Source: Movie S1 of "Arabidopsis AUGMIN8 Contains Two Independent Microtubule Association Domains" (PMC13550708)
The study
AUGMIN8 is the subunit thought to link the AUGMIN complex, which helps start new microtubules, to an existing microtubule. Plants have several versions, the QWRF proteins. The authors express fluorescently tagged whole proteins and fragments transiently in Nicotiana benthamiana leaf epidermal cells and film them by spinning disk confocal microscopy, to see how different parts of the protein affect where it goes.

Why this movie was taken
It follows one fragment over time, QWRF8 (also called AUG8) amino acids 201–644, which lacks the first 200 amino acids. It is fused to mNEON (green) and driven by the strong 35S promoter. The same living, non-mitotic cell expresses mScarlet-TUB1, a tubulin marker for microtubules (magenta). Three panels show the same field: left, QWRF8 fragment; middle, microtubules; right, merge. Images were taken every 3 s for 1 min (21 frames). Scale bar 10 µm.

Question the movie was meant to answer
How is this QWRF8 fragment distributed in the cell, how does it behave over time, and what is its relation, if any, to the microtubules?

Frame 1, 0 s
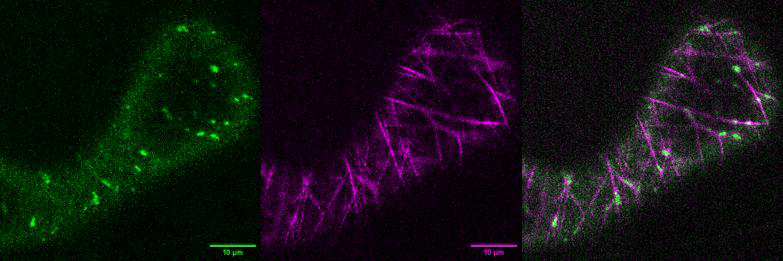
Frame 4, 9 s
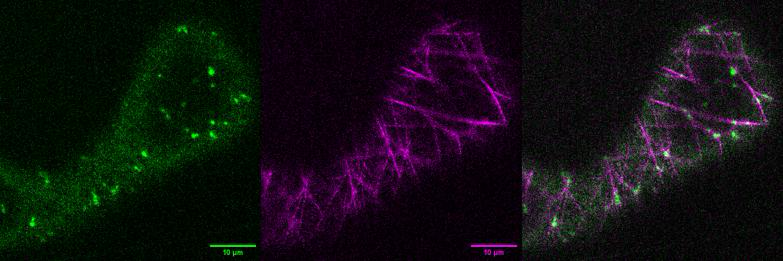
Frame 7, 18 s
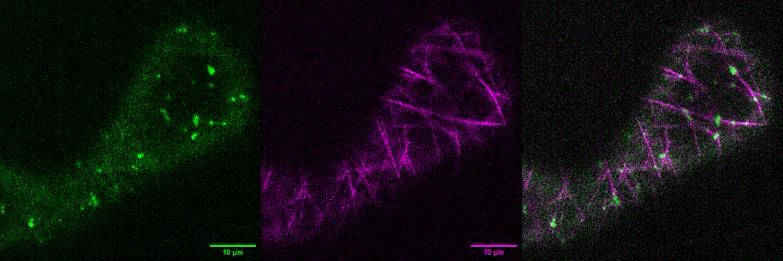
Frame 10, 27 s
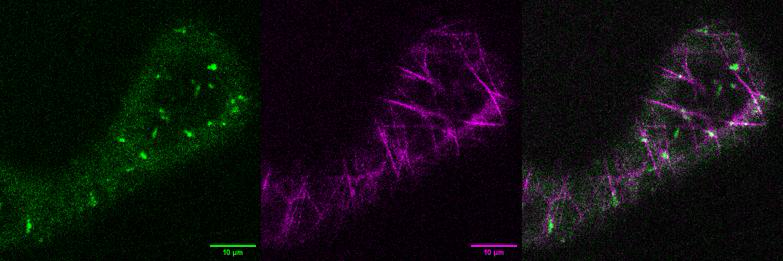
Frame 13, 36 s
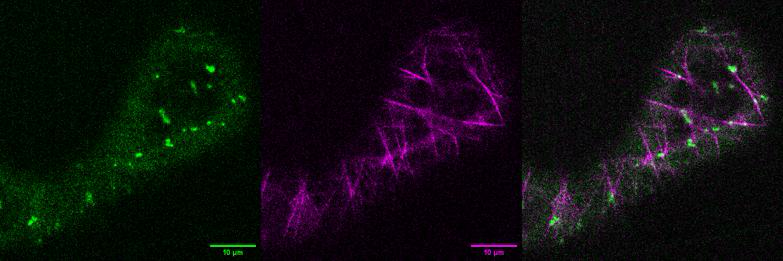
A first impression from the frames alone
Lasting fragment sites may favour places where microtubules meet or branch. Seen: a small fragment spot stays all minute on the upper-lobe V, about where a short second filament converges at a shallow angle. Another stays on the outer oblique filament near a joining side filament. The rod's fixed end sits where a side filament meets the long microtubule, and a further body held until about 30 s at a lower meeting point. Inference: the notes tested association with tubulin signal, not with junctions. A junction preference would be striking because augmin acts where new microtubules arise on old ones, so residues 201-644 might still join augmin or nucleation sites without the first 200 residues. Crossings also carry more tubulin and may simply trap bodies, and few sites are available.

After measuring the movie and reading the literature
No clear junction preference for lasting QWRF8 spots
In one cell, 7 of 14 long-lasting QWRF8-fragment spots on microtubules lay within about 1 µm of a place where microtubules meet, about what random points of equal brightness give (6.2), so no preference is shown, though a moderate one could be missed.

The tests that the nucleation idea needs, a gamma-tubulin or augmin marker, other constructs and other cells, cannot be run: there is one movie of one cell. The test that the junction claim needs was run and came out against it, with limited power.

The spots are real. About 15 in the lobe persist through most of the minute, and 14 of 15 lie on filaments, against 33 of 66 transient detections. Their placement is only loosely as the reader described. The V spot lies 1.1 µm from the meeting of a shallow pair, while the V apex is empty. The outer spot is 1.3 µm from its junction, and the rod's fixed end 0.9 µm. The lower body left at about 30 s, as a hazy band and other bodies streamed by. The list omits lasting spots far from junctions, and 9 of 15 hand-marked junctions are at background.

Compared with points of equal tubulin brightness on the same filaments, 7 of 14 spots lie within 1.1 µm of a junction against 6.2 expected. Nine drift-corrected settings give p 0.28-0.78. Hand-marked junctions, not drawn blind, agree.

Some measurements lean the other way. The first third gives 11 of 16 against 7.7 (p 0.08), but later thirds sit at or below chance. One uncorrected setting reached p 0.05. Lasting spots are nearer junctions than transient ones, 7/14 against 9/33, p 0.18. Power is modest: a true fraction of 80% would be found 87% of the time, but 60% only 28%. A very strong preference is unlikely; a moderate one is open.

The simplest account is lattice binding in an array where 40% of filament points are near some junction. The cause of holding is inferred, not tested. The paper describes bodies stopping on microtubules in this movie and, for full-length QWRF4 and QWRF8, no hot-spots and no nucleation at puncta. I could not see its figures. Crossover localisation of another augmin subunit, AUG3, is already noted in a review.

I also noticed a short side filament appearing at one lasting spot, 1 of 15. Under a fair null 6% of random filament points do as well, and a cytoplasmic band crosses there, so I do not claim a new branch. What remains is a negative, one-cell count; many more cells and a nucleation marker would settle it.

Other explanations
1. A weak or moderate real preference (about 0.2). For: the first-third results and the lasting-transient comparison above. Against: middle and last thirds at or below the null. Power is only 9-58% for true fractions of 50-70%, so this is not excluded; a preference of 80% or more is unlikely.
2. Trapping of flowing bodies at meeting points (overlaps with 1, about 0.1). For: the lower body held until a band swept by, n = 1. Against: transient on-filament bodies are near junctions less often than the null, 9 of 33 against 14.1. That counts against arrest there but not against longer holding there.
3. Augmin or nucleation sites (about 0.03). For: the AUG6-association span 438-463 lies within 201-644. Against: no nucleation at full-length puncta and no visible AUG6 on microtubules through the native complex in the paper. No marker here, so untested.
4. Bleed-through making false junction brightness: magenta rises by about 25% of green at transient bodies, with a broader profile, so streaming cytoplasm contributes. Stronger subtraction leaves no enrichment.

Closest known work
Nearest opened: PMC13550708 (source). Same movie; stops on microtubules are reported; junctions are not measured. Left as new: only a negative, low-power junction count from one cell.
PMC10095862 (review, opened at passages): a fraction of AUG3, another augmin subunit, at crossovers (citing Wang et al. 2018, not opened); SPIRAL2 aggregates at crossovers. Junction localisation of an augmin subunit is thus known in kind; here a truncated, overexpressed AUGMIN8 shows no detectable preference.
PMC8211667 (opened at passages): Msd1-Wdr8 puncta, 47-61% at nucleation sites, mostly branching, scored by watching daughters emerge; that test is missing here.
PMC6959270, PMC10284871 (abstracts only): TPX2-tubulin condensates on microtubules; another protein.

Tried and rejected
Junction tests over several ridge scales and thresholds, with and without drift correction and bleed-through subtraction, by thirds, and with hand-marked junctions. Low p values (0.05-0.09; 0.008 without brightness matching) occur at some settings, mainly in the first third; not accepted because the drift-corrected whole movie and later thirds do not agree. End enrichment: not found over the whole movie. New branch at a lasting spot: withdrawn after a fair null. Fixed-line kymographs not used for growth, because filaments drift off the lines. Not possible here: co-imaging with gamma-tubulin or augmin, full-length or N-terminal controls, other cells, crossings separated from branches (too few).

